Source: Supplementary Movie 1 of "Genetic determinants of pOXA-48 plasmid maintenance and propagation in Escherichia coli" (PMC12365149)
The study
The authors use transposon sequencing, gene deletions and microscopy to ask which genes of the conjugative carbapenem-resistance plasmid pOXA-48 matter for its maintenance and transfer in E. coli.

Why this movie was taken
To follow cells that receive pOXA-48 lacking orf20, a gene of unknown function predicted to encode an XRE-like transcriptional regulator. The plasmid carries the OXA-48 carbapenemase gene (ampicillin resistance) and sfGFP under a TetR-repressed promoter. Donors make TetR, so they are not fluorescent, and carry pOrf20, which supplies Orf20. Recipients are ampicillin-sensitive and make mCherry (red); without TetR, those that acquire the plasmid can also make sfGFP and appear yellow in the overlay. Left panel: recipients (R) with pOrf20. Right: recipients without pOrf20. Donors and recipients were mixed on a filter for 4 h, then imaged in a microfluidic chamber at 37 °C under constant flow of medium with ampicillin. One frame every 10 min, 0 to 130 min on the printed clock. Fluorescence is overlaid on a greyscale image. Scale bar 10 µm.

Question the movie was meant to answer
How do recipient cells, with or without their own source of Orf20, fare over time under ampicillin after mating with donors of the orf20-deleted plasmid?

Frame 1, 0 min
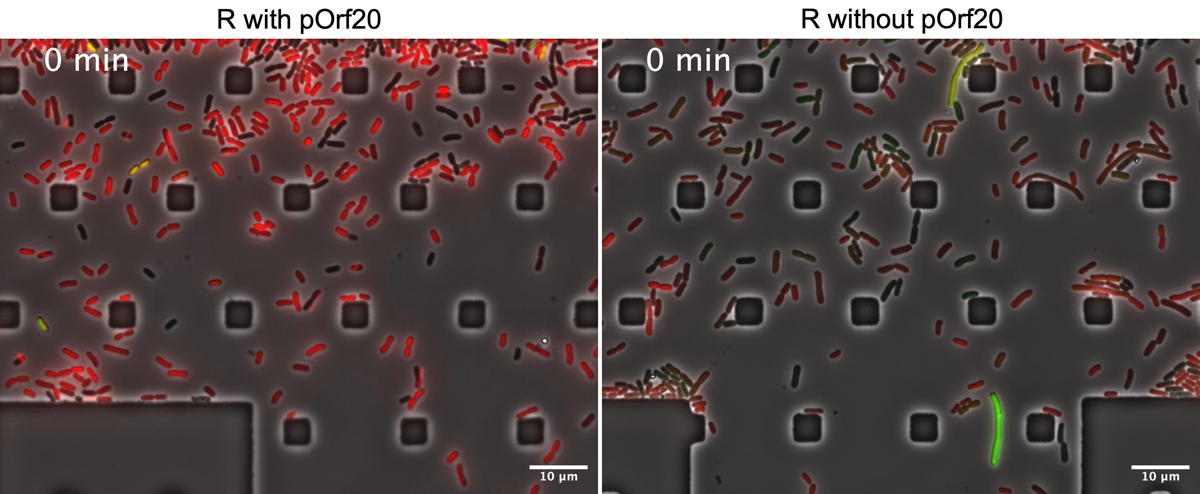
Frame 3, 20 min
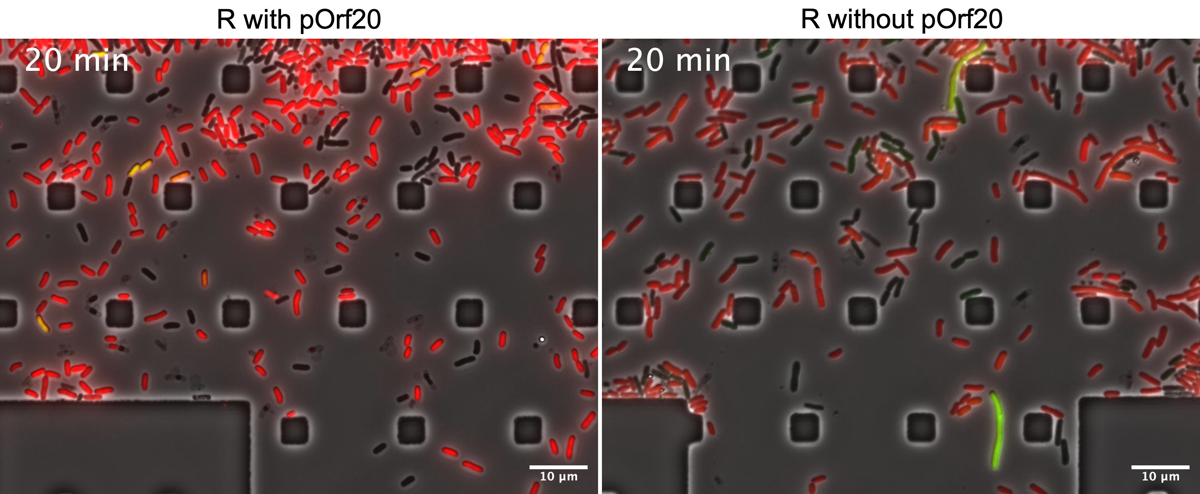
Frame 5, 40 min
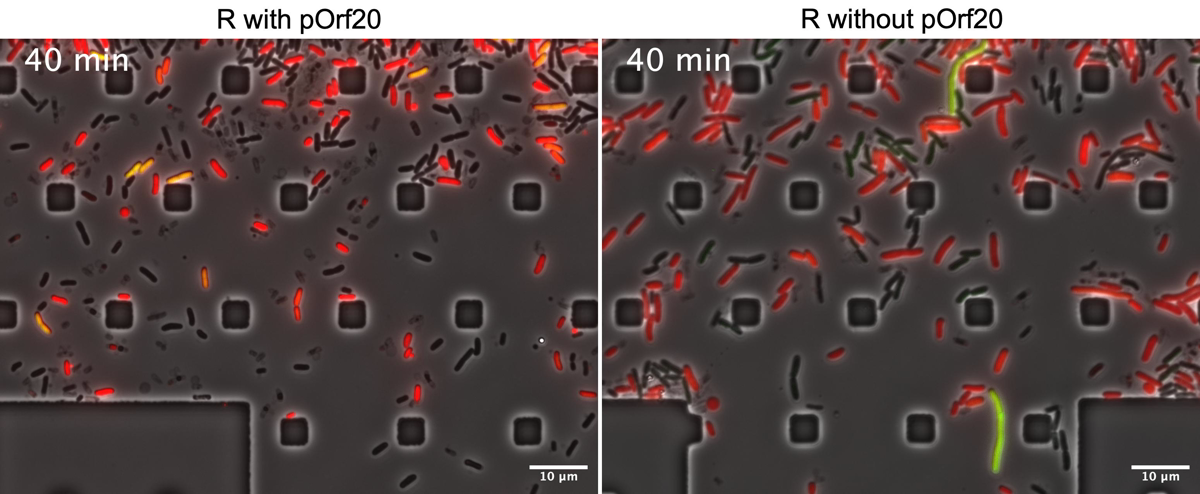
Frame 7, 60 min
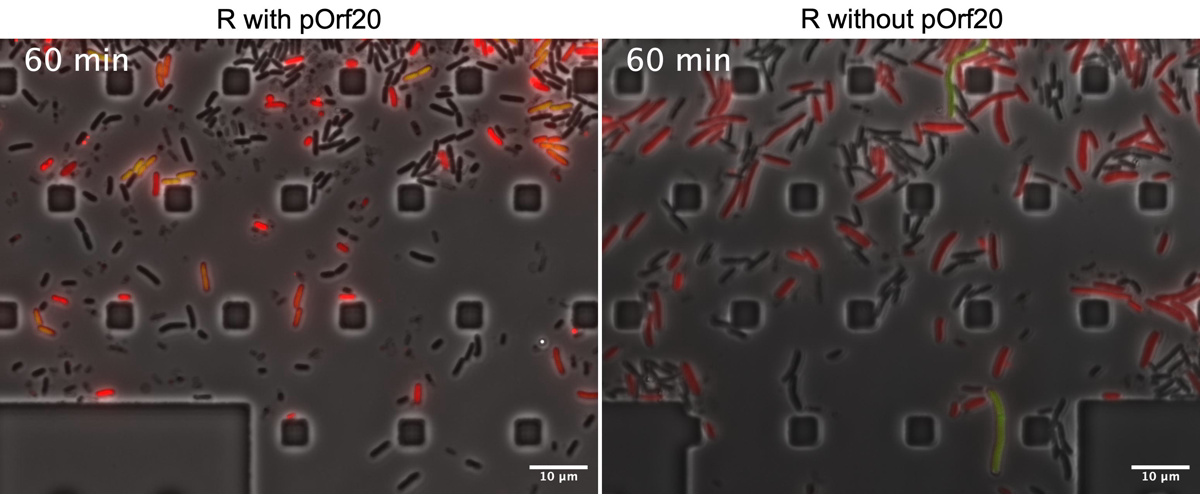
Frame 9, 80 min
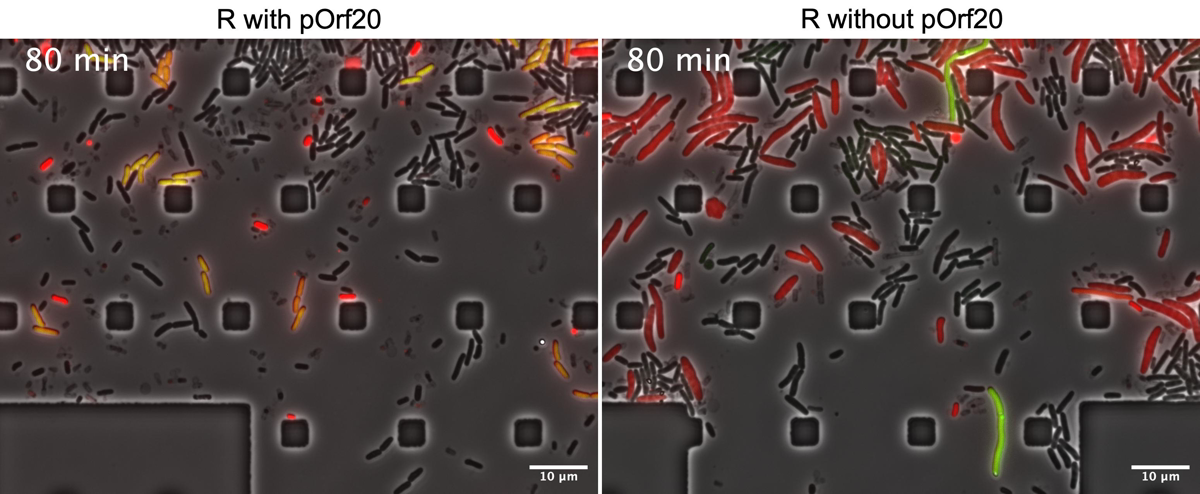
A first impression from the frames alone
Bright transconjugant filament grows very slowly although it remains intact and sfGFP-rich. Seen: the filament goes from about 13 to about 17 µm over 130 min with no division, while dark donor-like rods beside it multiply and sfGFP-poor filaments elsewhere lengthen much faster. The successive lengths in the notes add small, roughly similar increments rather than accelerating. Established: a simple block of septation normally leaves elongation near exponential. Inference: the plasmid arriving without Orf20 imposes a burden on biomass growth as well as division, such as unrepressed plasmid genes, overreplication or DNA damage, resembling zygotic induction of a repressed element. Donors make Orf20, so the defect would appear only on entry into a naive cytoplasm.

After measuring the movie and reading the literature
Undividing plasmid-receiving filament also grows slowly
One bacterium that received the resistance plasmid without its regulator Orf20 stayed alive, bright and undivided for two hours and grew several times more slowly than most of the elongating red cells around it; why is untested.

The cause of this slow growth cannot be decided here. The movie contains no wild-type plasmid control in recipients without pOrf20, no entry times, no rescue, and no copy-number, SOS or DNA reporter. What can be tested is the growth itself.

Only two sfGFP-bright cells are in the right panel. Neither divides in 130 min. One is fully visible: its length rises from 12.9 to 17.6 µm, a doubling time near 300 min, and a second method gives 296 min. The rate does not accelerate, but less than half a doubling was seen, so a linear law is not established. The other filament is cut by the frame; its visible part lengthens little, which is consistent but not a second measurement.

How unusual is this? Among 12 red, sfGFP-poor cells tracked in the same panel, 9 elongated, with area doubling in 32-44 min and length in 36-90 min; 3 did not elongate. The filament by the same type of measure gives 142 min by area and 368 min by length. It is therefore several times slower than most red cells, by a smaller factor in area than in length, and red cells that stop growing also exist. In the left panel, a pair of yellow transconjugants, bright from the start, divides with an area doubling time near 42 min. The upper right filament displays no more green than this pair until 80 min, yet does not divide, which argues against sfGFP load alone; panel scaling could differ.

A burden from an unregulated plasmid is the leading reading, at even odds, and derepression of plasmid genes is a less certain mechanism. An individual sick or old filament remains a serious rival. Extrapolating backwards suggests that the cell once grew faster, so the slowing probably came after entry rather than at entry; this is inference.

The paper reports the elongated cells and "halted division" but no growth rate in the text, the opened Fig. 2, the movie legend or the supplement passages and figure legends examined. The nearest known case opened is ICEclc ParA-Shi, which delays division and later lowers elongation; RacR offers the same repressor logic. What is new is one slowly elongating pOXA-48 transconjugant, a new case of a known kind. Timing many transconjugants from entry, alongside a wild-type plasmid with the same reporter, would settle it.

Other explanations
1) Individual sick, old or DNA-damaged filament, not specific to Orf20 (0.25). For: n = 1, already 13 µm at 0 min, 3 of 12 red cells also fail to elongate. Against: 1 red cell lengthens exponentially to 21.6 µm, so length alone need not slow growth; that filament was younger.
2) sfGFP overproduction (0.12). For: lower filament is the brightest object (peak 201-218). Against: a left-panel pair with peak 137-179 divides with area Td about 42 min, while the upper right filament, with peak only 124-152 up to 80 min, does not divide. Panel display scaling may differ, so not excluded.
3) Ampicillin stress (0.08). For: three red cells stop elongating. Against: the filament does not bulge or lyse; 9 of 12 red cells under the same drug elongate fast. The paper's lost-plasmid reading of red cells is itself inferred.
4) Chamber or adhesion limits (0.03). Against: open space, neighbours multiply.
5) Measurement artefact (0.02 for length). Against: two length methods agree. The area rate is less secure.

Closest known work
Nearest opened: PMC6812849 (ICEclc ParA-Shi): genes of a mobile element in Pseudomonas delay division first and lower elongation later, in about 200 tracked cells. Same: division block, later slowing. Differs: element, genes, induced expression. Left as new: only that one orf20-deleted pOXA-48 transconjugant in E. coli elongates slowly.
PMC12365149 (source): same cells, elongated with halted division; no rate.
PMC5700373 (RacR): horizontally acquired repressor essential because it silences toxic genes; growth defect and filamentation on knockdown; no conjugation.
PMC7919528: new transconjugants transiently slow or lagging, population level.
PMC7314908: RP4 zygotic induction through missing repressors; transcriptome only.
PMC4926192 (lambda P; abstract only): SOS-independent filamentation and plasmid curing.
Calvo-Villamañán et al.: known only through the source paper; not found in two searches, not read.

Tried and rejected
Dropped: the first draft's "about seven times slower than red neighbours", which rested on two selected red cells; the 12-cell count gives 3-4 times by area, 4-10 times by length against 9 growers, and no difference in sign against 3 that do not elongate. Rejected: frame-7 defocus as cause of the trend. Not claimed: a truly linear law. Not used: donor areas (pillars), yelA doubling time (threshold-inflated), automatic red1 track after 90 min (merged, hand-traced instead). In a check major-axis length underestimates bent cells, and tracks stop when cells merge or leave. Instant arrest on entry is disfavoured by back-extrapolation only. Nine literature searches found no elongation rate for such transconjugants.

